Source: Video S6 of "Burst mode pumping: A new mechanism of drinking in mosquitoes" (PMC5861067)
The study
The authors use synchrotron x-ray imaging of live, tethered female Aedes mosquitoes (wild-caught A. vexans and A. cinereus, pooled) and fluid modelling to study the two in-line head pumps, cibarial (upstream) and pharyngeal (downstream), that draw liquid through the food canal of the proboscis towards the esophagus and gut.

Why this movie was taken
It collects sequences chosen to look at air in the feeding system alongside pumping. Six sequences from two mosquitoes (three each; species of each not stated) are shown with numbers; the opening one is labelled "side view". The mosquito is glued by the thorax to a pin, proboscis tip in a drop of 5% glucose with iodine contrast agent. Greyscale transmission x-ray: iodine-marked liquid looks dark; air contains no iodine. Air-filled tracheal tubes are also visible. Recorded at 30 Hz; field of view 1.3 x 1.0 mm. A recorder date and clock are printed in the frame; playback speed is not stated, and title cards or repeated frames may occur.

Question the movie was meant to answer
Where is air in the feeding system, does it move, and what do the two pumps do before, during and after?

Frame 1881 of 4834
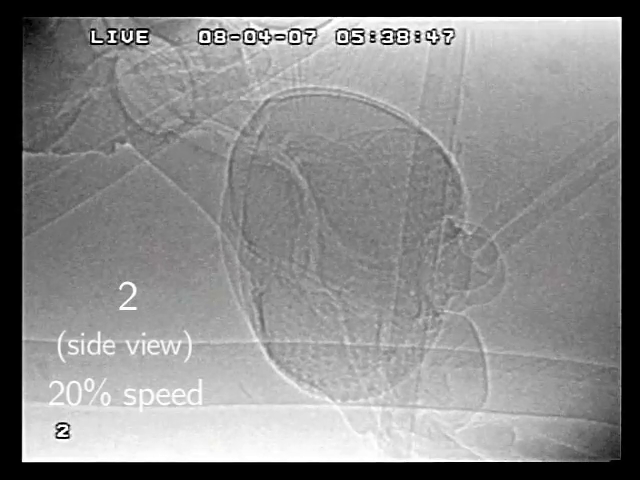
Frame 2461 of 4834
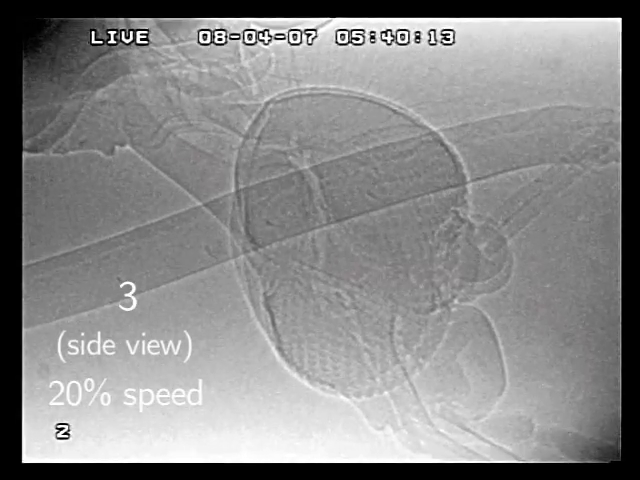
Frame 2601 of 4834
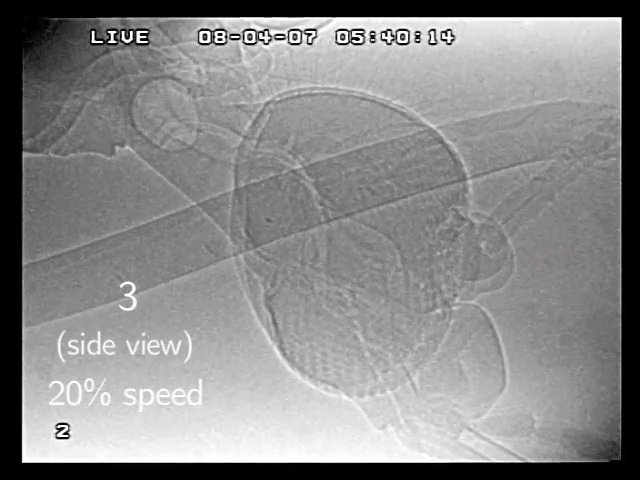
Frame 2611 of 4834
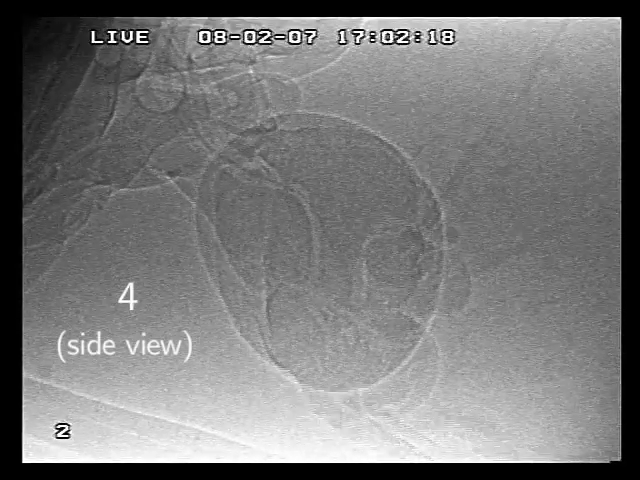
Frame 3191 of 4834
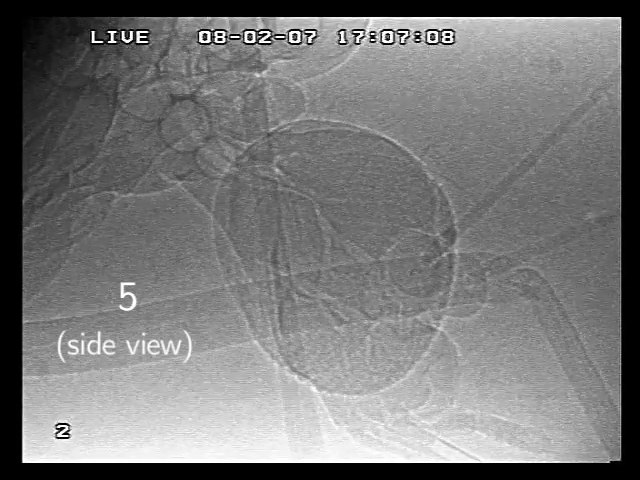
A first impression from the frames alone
Expelled air rounds into a bubble far more slowly than surface tension alone would require. The pharynx collapses in less than about 0.06 s, but the air tongue takes roughly another 0.1-0.2 s to become a nearly round bubble about 0.16 mm across. Free capillary recoil at this size in a watery liquid should take far less than a millisecond (order-of-magnitude estimate from standard fluid physics). The slow step is therefore probably something else: a wet esophageal wall relaxing, liquid draining past a snug bubble, a constriction holding the tail, or air still arriving. The rounding time could report foregut wall compliance, which the background does not mention.

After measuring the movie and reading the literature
Swallowed air stays oval in the gut entrance
In two mosquitoes, one air bubble each of about 2 nanolitres stayed oval instead of becoming round after a gulp, which suggests, but does not prove, that the gut wall and slow-moving liquid hold its shape.

When this mosquito's pharynx closes after a burst, the air in the neck does not snap into a ball. The first reader noticed this and argued that surface tension is too fast to be the slow step. The measurements support that point but change the description. The proposed cause, foregut wall compliance, could not be tested: no wall is visible and only every 9th frame was available.

The replay is sound: real-time frames match slow frames one to one and give the same outlines. The pharynx is wide at 2494 and collapsed one 60 ms sample later. The air is still an open column at 2503 and an almost closed oval, 186 by 146 micrometres, at 2512. The rear rim then settles with a time constant near 0.09 s, from few points. Volume, about 2.1 nL, does not rise after 2512; before that it is unmeasured. Part of the air was already in the neck about 0.8 s earlier.

The bubble never becomes round. Its aspect ratio falls from 1.28 to 1.19 in 0.6 s and is still 1.15-1.20 over the next two seconds. A second mosquito's 2 nL bubble stays near 1.3. So 2 of 2 bubbles of this size, one per animal, stay oval, where a free bubble should be spherical. The one smaller bubble, 0.83 nL, is at 1.08 from its first sample.

Several results narrow the claim. Slow settling directly after a burst is clear in only 1 of 3 measured bubbles. In sequence 4 the aspect ratio first rises, perhaps from incomplete outlines. One sequence 2 bubble is somewhat oval (1.10-1.14) at only 1.3 nL, so size is not the whole story. In sequence 2, 2 of 2 merged bubbles withdrew their tails over 0.25-0.3 s, but my pharynx trace would miss an air-filled burst. Darkening round the bubble fits liquid gathering there, with flat controls, yet those regions touch the moving rim.

The simplest account is a bubble filling a wet tapering tube, shaped by the lumen and slowed by liquid exchange. Wall relaxation remains possible.

The paper shows what appears to be this event in Figure 5e-h and reports air passing to foregut bubbles. In the passages read it does not treat bubble shape or timing, and its model neglects bubbles and capillarity. Searches found no direct precedent in mosquitoes, but confined bubbles are well-known physics. This is a modest new case of a known kind.

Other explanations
(a) Elastic or viscoelastic relaxation of the foregut wall sets the 0.09 s (about 22%). For: rim moves outward at nearly fixed volume; oval is held. Against: 2 of 2 sequence 2 tails withdraw slowly, apparently without a burst; but my pharynx trace cannot detect an air-filled burst (in sequence 3 it changes by only ~0.01-0.02), so that argument is weak. Not separable from confinement here. 
(b) Air still arriving (about 12% as main cause). For: 2503-2512 unmeasured; sequence 4 fits rise 1.33, 1.77, 1.99 nL in the first samples (outline partly incomplete). Against: sequence 3 volume flat from 2512 and pharynx already collapsed. 
(c) Replay or blending artefact (under 3%). Against: one-to-one match and equal fits on real-time frames. 
(d) Constriction holding the tail (about 3% as sole cause). Against: neck air gone by 2512 while the oval persists. 
(e) Free capillary recoil as the slow step: excluded by estimate (about 0.1 ms; standard physics, not measured). 
(f) Display stretch: unlikely; active area 600 x 446 px fits 1.3 x 1.0 mm within ~4%, and the same scaling gives AR 1.06-1.10 in sequence 5.

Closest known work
Nearest paper opened: PMC5861067 (source; keyword passages, Figure 5). Same event: air passed to a foregut bubble in burst pumping. Left as new: the lasting oval in 2 of 2 bubbles of ~2 nL, and the ~0.1-0.2 s settling in 1 event. Not opened, search abstracts only: PMC11597405 (bubble trains in butterfly/moth proboscis drinking, X-ray and models; same theme, other insects and organ); PMC4604556 (X-ray pump study of Aedes togoi and Anopheles sinensis; abstract opening mentions no air); PMC4614491 and PMC7615153 (air, liquid and surface tension in airways and liquid-lined tubes). That a bubble in a narrow wet tube keeps a confined shape and moves as fast as liquid can be displaced is established knowledge.

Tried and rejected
Ellipse fits before 2512 (column open, method-dependent) discarded. A larger fitting call returned nothing; simplified in a check. Exponential fits to halo brightness too loose to use. Same event at another sampling phase in Video S4: not found. Linking tail withdrawal to pump strokes, or ruling out a burst from the pharynx trace: too noisy, and blind to an air-filled burst. Searches for foregut compliance and confined bubbles in insects: nothing direct.

